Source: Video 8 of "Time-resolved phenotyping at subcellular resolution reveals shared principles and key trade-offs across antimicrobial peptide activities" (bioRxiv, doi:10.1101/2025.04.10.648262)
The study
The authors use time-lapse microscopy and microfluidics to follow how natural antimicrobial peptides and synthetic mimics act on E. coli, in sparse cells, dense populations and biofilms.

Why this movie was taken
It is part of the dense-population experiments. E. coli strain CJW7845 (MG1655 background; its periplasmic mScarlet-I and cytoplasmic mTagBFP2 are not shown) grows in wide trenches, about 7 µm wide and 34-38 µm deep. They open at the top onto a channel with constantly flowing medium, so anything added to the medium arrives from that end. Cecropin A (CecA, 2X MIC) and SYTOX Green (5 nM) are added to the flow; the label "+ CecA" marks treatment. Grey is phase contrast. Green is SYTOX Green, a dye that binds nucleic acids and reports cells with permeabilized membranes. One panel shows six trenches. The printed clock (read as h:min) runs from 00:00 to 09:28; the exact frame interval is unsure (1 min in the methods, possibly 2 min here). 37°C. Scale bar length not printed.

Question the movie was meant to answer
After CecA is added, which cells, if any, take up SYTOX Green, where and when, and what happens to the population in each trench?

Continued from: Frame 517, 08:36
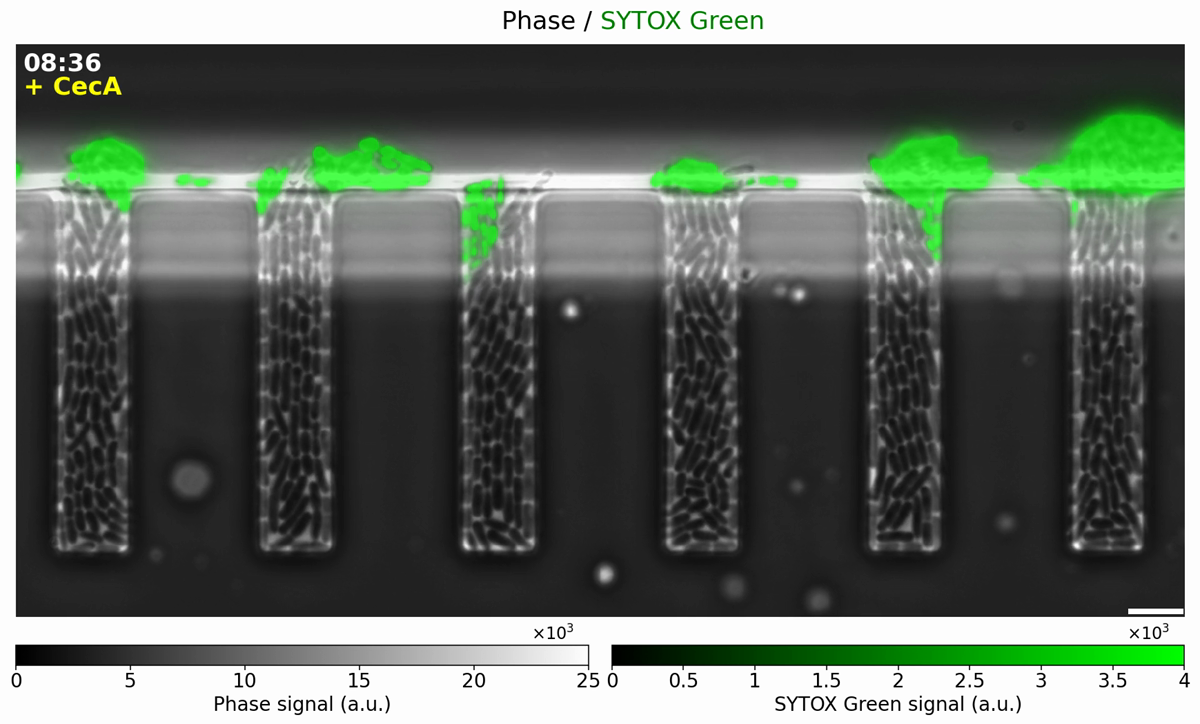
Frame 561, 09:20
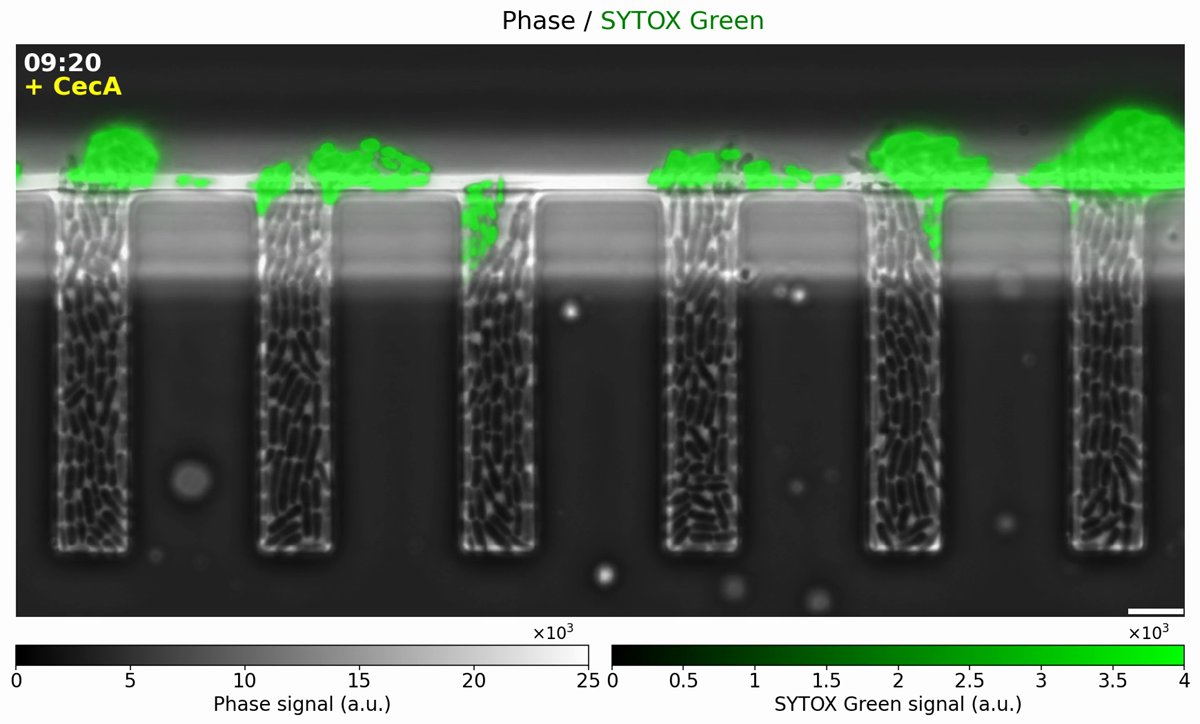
The fourth colony loses part of its dead cap and rebuilds it outside the trench, from cells that growth delivers into the CecA flow. By 08:43 much of the cap is gone and unstained rods poke through the mouth. From 08:58, SYTOX-positive cells spread across the lip again and form a trail downstream, while the rods just inside stay unstained and tightly packed. Most are probably fresh casualties that lodged long enough to be permeabilized, with some rearranged older cells. Packing survives this loss, so a retreat is not inevitable.

In the first trench, unstained front cells loosen around 08:51 beside the stained wedge, then refill the mouth in files that push the wedge onto the lip by 09:20. Growth also squeezes the fifth's wedge to a thin strip, and unstained rods emerge along its cap's upstream edge. The second's wall patch, the third's patch and the sixth's large cap persist.

Almost nine hours into treatment, deep cells remain phase-dark and unstained: CecA keeps killing at the exit without visibly depleting the growing reservoir.

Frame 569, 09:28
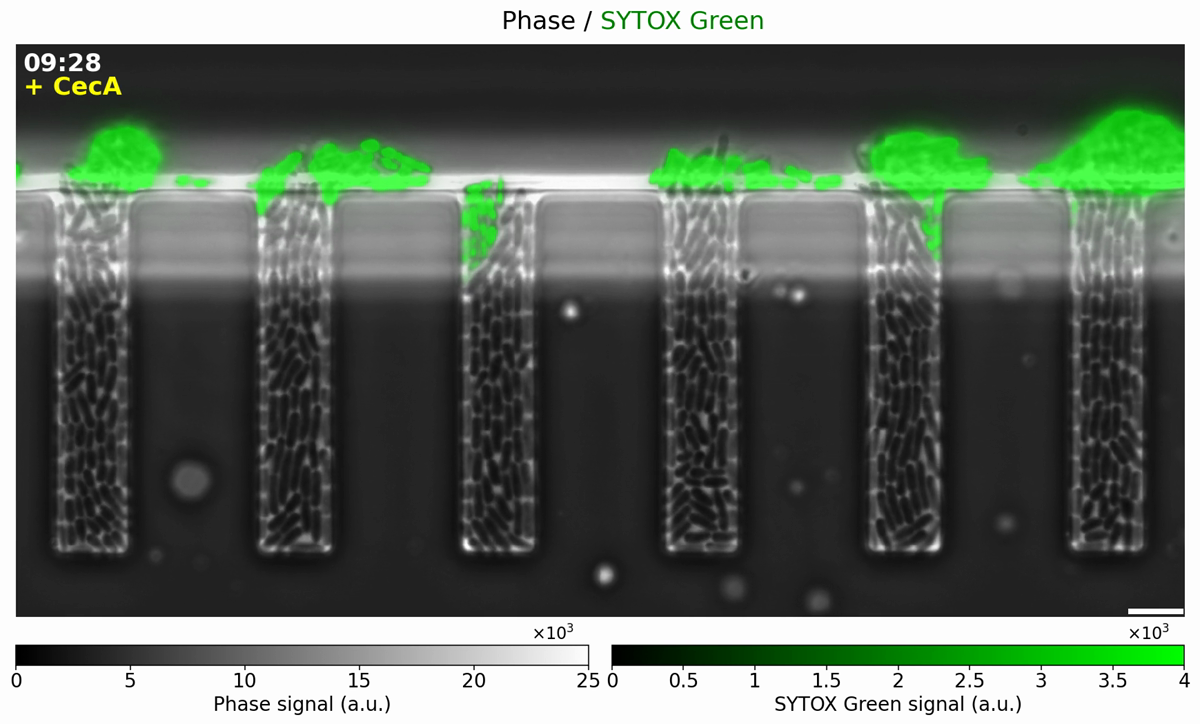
The intact interiors are still exporting cells through gaps in the dead caps, so the standoff holds to the end of the movie. At the fourth mouth, unstained rods push out through the SYTOX-positive layer: some lie along the cap at 09:25, are mostly gone by 09:27, and another projects at 09:28. The flow probably removes them before enough CecA accumulates, so the cap leaks rather than seals. Unstained rods also come and go along the fifth cap's upstream edge.

In the first trench, the cap shifts slightly downstream and unstained rods fill the space left, while those just inside tilt and jumble, probably because their confinement eased. The second's wall patch leans outward, whereas the third's barely moves.

About nine hours into treatment, deep cells everywhere remain phase-dark and unstained; the deepest SYTOX, in the third trench's wall patch, lies only about 10 µm inside its mouth. Growth has sustained every population. Brief residence could explain why cells passing the mouth escape staining, but not why cells at the closed end, which stay far longer, do. Capture of CecA by the outer cells, dead or alive, is the more likely shield for them, although dilution of bound peptide by growth could help and this movie shows neither.

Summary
Each trench works as a growth-driven conveyor: crowded *E. coli* divide toward a single exit, where CecA arrives. Before treatment, colonies grew but also lost loose front cells. The treatment label appears at 00:23, and SYTOX first marks the outermost cells between 00:53 and 01:20, roughly in order of each front's distance from the mouth. The unstained interiors kept growing, carried many permeabilized cells outward and reached the mouths between about 01:42 and 02:48, growing past some that stuck to the walls. Dead cells gathered into caps on the lips and wedges along the walls. These caps cycled: growth and flow broke them off, often within one frame (02:08, 03:35, 03:44, 04:20, 04:40, 05:29, 05:53), and newly permeabilized cells helped rebuild them. Losing a cap sometimes loosened the colony and let intact cells escape, as in the fourth trench by 04:38 and 07:51, but regrowth refilled it. Packed interiors kept expanding, with a doubling time of about 50 minutes of clock time early and 60 late. At 09:28 all six trenches were packed with phase-dark, unstained cells beneath or beside dead ones.

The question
The movie clearly answers which cells stain, where and when. None stains at 00:00. After CecA, staining begins at each colony's front, then stays at or near the mouths, along the walls and in channel deposits (03:16, 04:38, 06:46, 09:28). A few dim cells were left about halfway down the walls until about 02:50; after 05:42 nothing stains deeper than about 10 µm. Every population persists through growth despite killing and escape.

It answers only partly why the interior survives: neither CecA nor its binding is visible. Cells within 5 µm of an open mouth are pushed out in roughly 10 to 17 minutes, slightly faster than the 18 to 20 minutes some uncovered cells took to stain, so brief residence could spare many exported cells. It cannot protect the closed end, where cells stay much longer. Capture by outer cells fits better. In companion movies of this study, naturally fluorescent LL-37 reaches the closed end of an empty trench but stays in the outer part of packed ones, whereas PR-39 arrests growth throughout a packed trench, so packing alone is not a barrier to every peptide. For CecA itself capture remains an inference. An unstained cell is also not proven unharmed; continued growth is the stronger evidence.

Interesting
1. Dead cells cohere and break away collectively, while the third trench's wall patch grows until about 03:30 and then stays nearly fixed to 09:28. Released DNA or altered envelopes may glue them. I am confident of the behaviour, not the cause. DNase treatment, mutants with altered surface structures and different device coatings would test it.

2. Unstained rods pass beside dead cells and leave through gaps, so killing at the mouth may depend on how long a cell stays there. I am moderately sure. Tracking single cells with fluorescent CecA, at several flow rates, would relate residence time and bound peptide to staining. Replating or re-imaging exported cells would show whether they survive.

3. Deep cells shorten from about 3 µm in the first hour to 2.3 µm at the end, while growth slows by about a fifth. Nutrient limitation in packed trenches could cause both. With LL-37, smaller and starved *E. coli* are permeabilized later (PMC11774018), so this might add to protection. I am moderately sure of the trend, from an incomplete sample of cells, and unsure of the cause. Full segmentation, untreated controls and richer or poorer medium would test this.

